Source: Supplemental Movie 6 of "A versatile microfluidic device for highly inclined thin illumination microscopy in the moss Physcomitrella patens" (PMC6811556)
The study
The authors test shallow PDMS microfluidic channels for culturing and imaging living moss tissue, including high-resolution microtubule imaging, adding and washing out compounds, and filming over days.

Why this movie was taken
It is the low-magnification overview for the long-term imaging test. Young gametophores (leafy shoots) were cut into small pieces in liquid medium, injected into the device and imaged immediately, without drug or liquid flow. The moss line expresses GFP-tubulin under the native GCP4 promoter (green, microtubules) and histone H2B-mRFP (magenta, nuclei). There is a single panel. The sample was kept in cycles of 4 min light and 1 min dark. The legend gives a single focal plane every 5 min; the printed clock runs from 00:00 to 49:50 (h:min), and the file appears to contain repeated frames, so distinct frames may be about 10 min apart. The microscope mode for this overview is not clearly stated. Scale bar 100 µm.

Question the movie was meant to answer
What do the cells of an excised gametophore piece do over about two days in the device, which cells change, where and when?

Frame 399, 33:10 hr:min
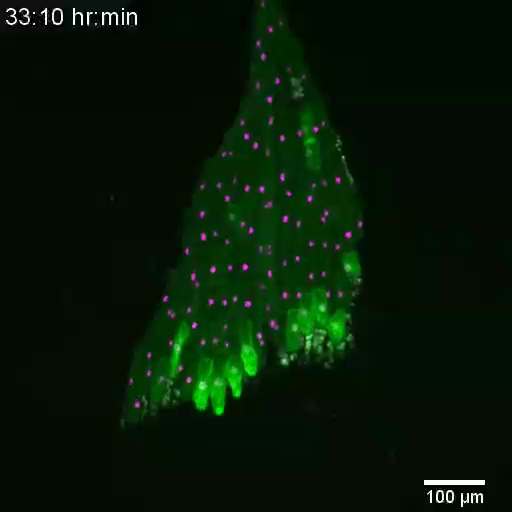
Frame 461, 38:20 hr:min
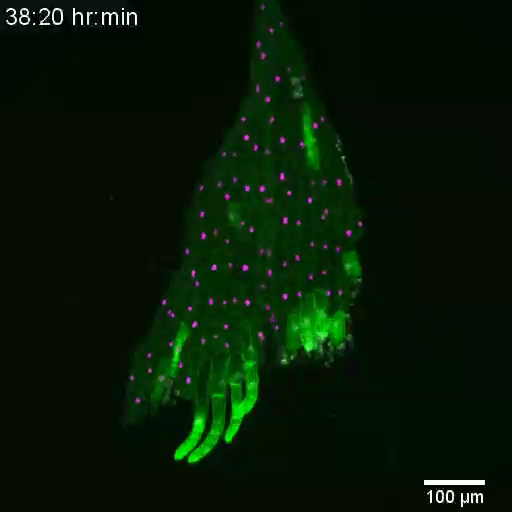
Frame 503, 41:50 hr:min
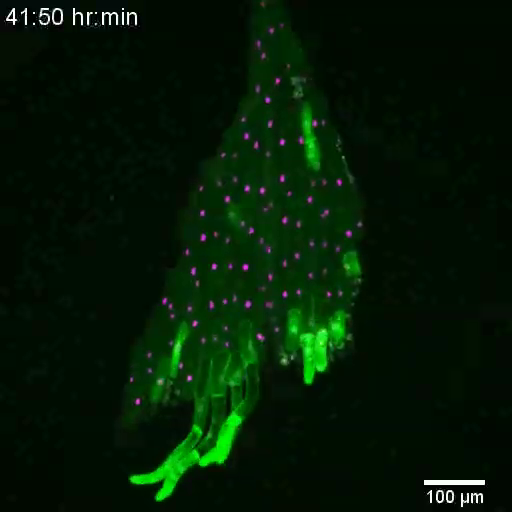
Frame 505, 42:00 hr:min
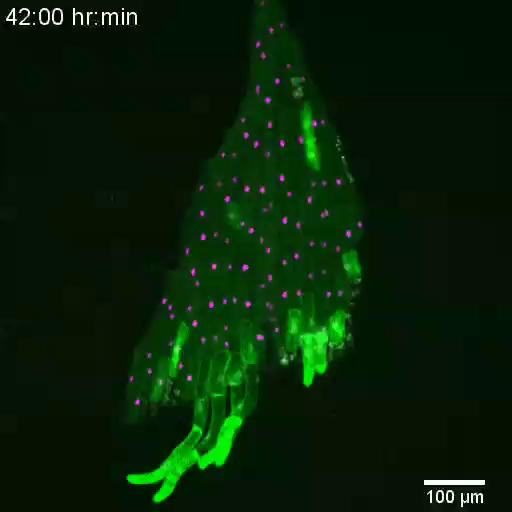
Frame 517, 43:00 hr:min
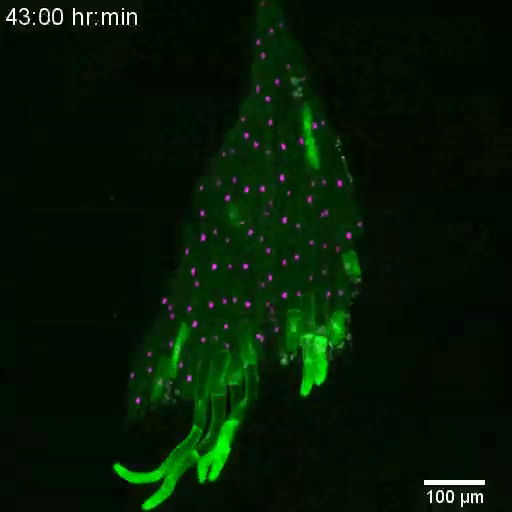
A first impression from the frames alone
One isolated interior cell activates with no visible wound beside it. A single patch of GFP-tubulin emerges faintly from about 31–33 h and stays at nearly twice its surroundings to the end, while adjacent cells remain dim. Activation elsewhere borders cut or damaged tissue. The cell could have invisible local damage, a dead or disconnected neighbour, or a stochastic response to leaf-wide loss of shoot signals. It never grows out and its outline fluctuates.

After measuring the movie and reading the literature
One inner moss-leaf cell lights up alone
In one cut moss leaf, 1 of 141 cells followed brightened in mid-blade with no visible wound beside it, gaining tubulin signal and losing nuclear label as most regenerating cells do, but about ten hours later, more weakly and without growing out; the cause was not tested.

First, what cannot be tested: whether this cell or its neighbours are injured or disconnected, whether its state is reprogramming, and how often it happens. There is one such cell among 141 tracked nuclei, in one leaf and one movie, and no other movie can test it.

When a moss leaf is cut, cells facing the wound become protonema stem cells, while others are said to stay as they are (PMC12316476; PMC6511839). Here a patch the size of one leaf cell brightens in mid-blade, some 77 µm from the margin and 181 µm from the next activated nucleus. It is the only gain on the leaf not joined to a damage-bordering cluster; the other 18 activated nuclei all lie in such clusters. Its green ratio to surroundings is 1.19 ± 0.07 until about 30 h, reaches about 2.2 by 35 h and holds. The clusters switch on at 19-22 h and reach 3.8-5.6.

The signal belongs to the leaf: it forms around a nucleus seen there from the first frame, with steady surroundings and little drift. The fluctuating outline is compression.

The cell also loses histone label, to 0.23 of its 20 h peak, or 0.28 by integrated signal; in each case one of 122 inactive nuclei falls lower. The fall begins before the green rise. Activated nuclei as a group fall more than inactive ones (medians 0.43 and 0.93), but range from 0.08 to 0.90, so this is supporting evidence and not a signature.

Two things count against a tidy story. The touching nucleus also fades, to about 0.53, near the lowest 5% of inactive nuclei, so the event may not be confined to one cell. And a stressed cell could produce green gain and nuclear fading; low red and blue argue against this, but there is no GFP-free control.

No wound is visible: five traced neighbouring nuclei persist, and grey damage signal matches control interior while the same measure finds the cut, margin and gap. Broken connections would be invisible, and isolated cells reprogram readily (PMC5432521), so a hidden local trigger is my leading guess.

The source paper does not describe this cell; it proposes that all excised cells partly reprogram while outgrowth is inhibited in some, and its only figure of the experiment cannot show it. Activation without outgrowth is known in cut-edge cells (PMC5290140) and isolated pairs (PMC5432521). What is left as new is the interior position, once. Counting such cells in many leaves, with viability and transport dyes, would decide.

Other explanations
Triggers within the best explanation (together 65%):
A. Hidden injury or broken cell-cell connections, about 40%. For: all 18 other activated cells lie in damage-bordering clusters; isolated cells reprogram in 93% of cases (91 of 98, PMC5432521). Against: no lost neighbour nucleus and no grey signal, although neither test can see broken connections.
B. Response to excision with no local damage, about 25%. For: nothing visible beside it; the source authors argue that all excised cells partly reprogram. Against: 122 of 141 nuclei show no green gain; no uncut control.
Other explanations:
C. Stressed or dying cell, with green autofluorescence or stress-related GFP rise, about 25%. For: H2B falls, no growth, touching nucleus also fades late, no GFP-free control. Against: red and blue in the core stay about 7-16 while green goes from about 37 to 90; visible damage here is grey; signal is held 15 h.
D. Different prior cell state, about 5%. Before 30 h its green ratio was only about 1.2.
E. Overlay, focus or display artefact, about 5%. Against: fixed place, pre-existing nucleus, flat surroundings. A local focus shift could lower H2B, but would not raise green.

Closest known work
Nearest: PMC5432521 (opened). Single isolated leaf cells reprogram (91 of 98); adjacent cells inhibit each other; cells that fail show nuclear expansion and sometimes transient protonema-marker signal. Same: partial state without tip growth. Differs: cells were isolated by laser or knife, not embedded in living blade; it reports nuclear expansion, not H2B loss.
PMC5290140 (opened): PpCSP1-Citrine rises in most edge cells, fewer than half protrude. Differs: cells facing the cut; non-protruding cells decline after 24-36 h, whereas this cell holds its signal.
PMC12316476 (opened): cells not facing the cut keep their original state; some cut-facing cells switch STEMIN1 on transiently. It cites Gu et al. 2020 (DNA damage reprograms leaf cells), which I did not open.
PMC6511839 (opened): intact cells not facing the cut are not reprogrammed.
PMC3344888 (opened): CYCD;1 reporter only at the cut edge.
Left as new: one interior cell, with no visible damage beside it, showing a late, sustained, non-growing version of the signal. No opened paper or search hit describes this.

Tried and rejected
Drift, exposure step, overlay: rejected. Dead neighbour by nuclear loss: none among five traced. Grey damage beside the cell: none above control. H2B fall as mere spreading: rejected by integrated signal. Second lone interior blob: none. Pulsating outline: rejected. A distance-to-damage test was uninformative: its grey map also marks the midrib and only 3 nuclei passed. Compression prevents timing finer than about 0.5 h. First script failed on a missing module. Searches 8, 9, 14, 15, 18, 21, 25, 28 found no report of a lone interior activation.

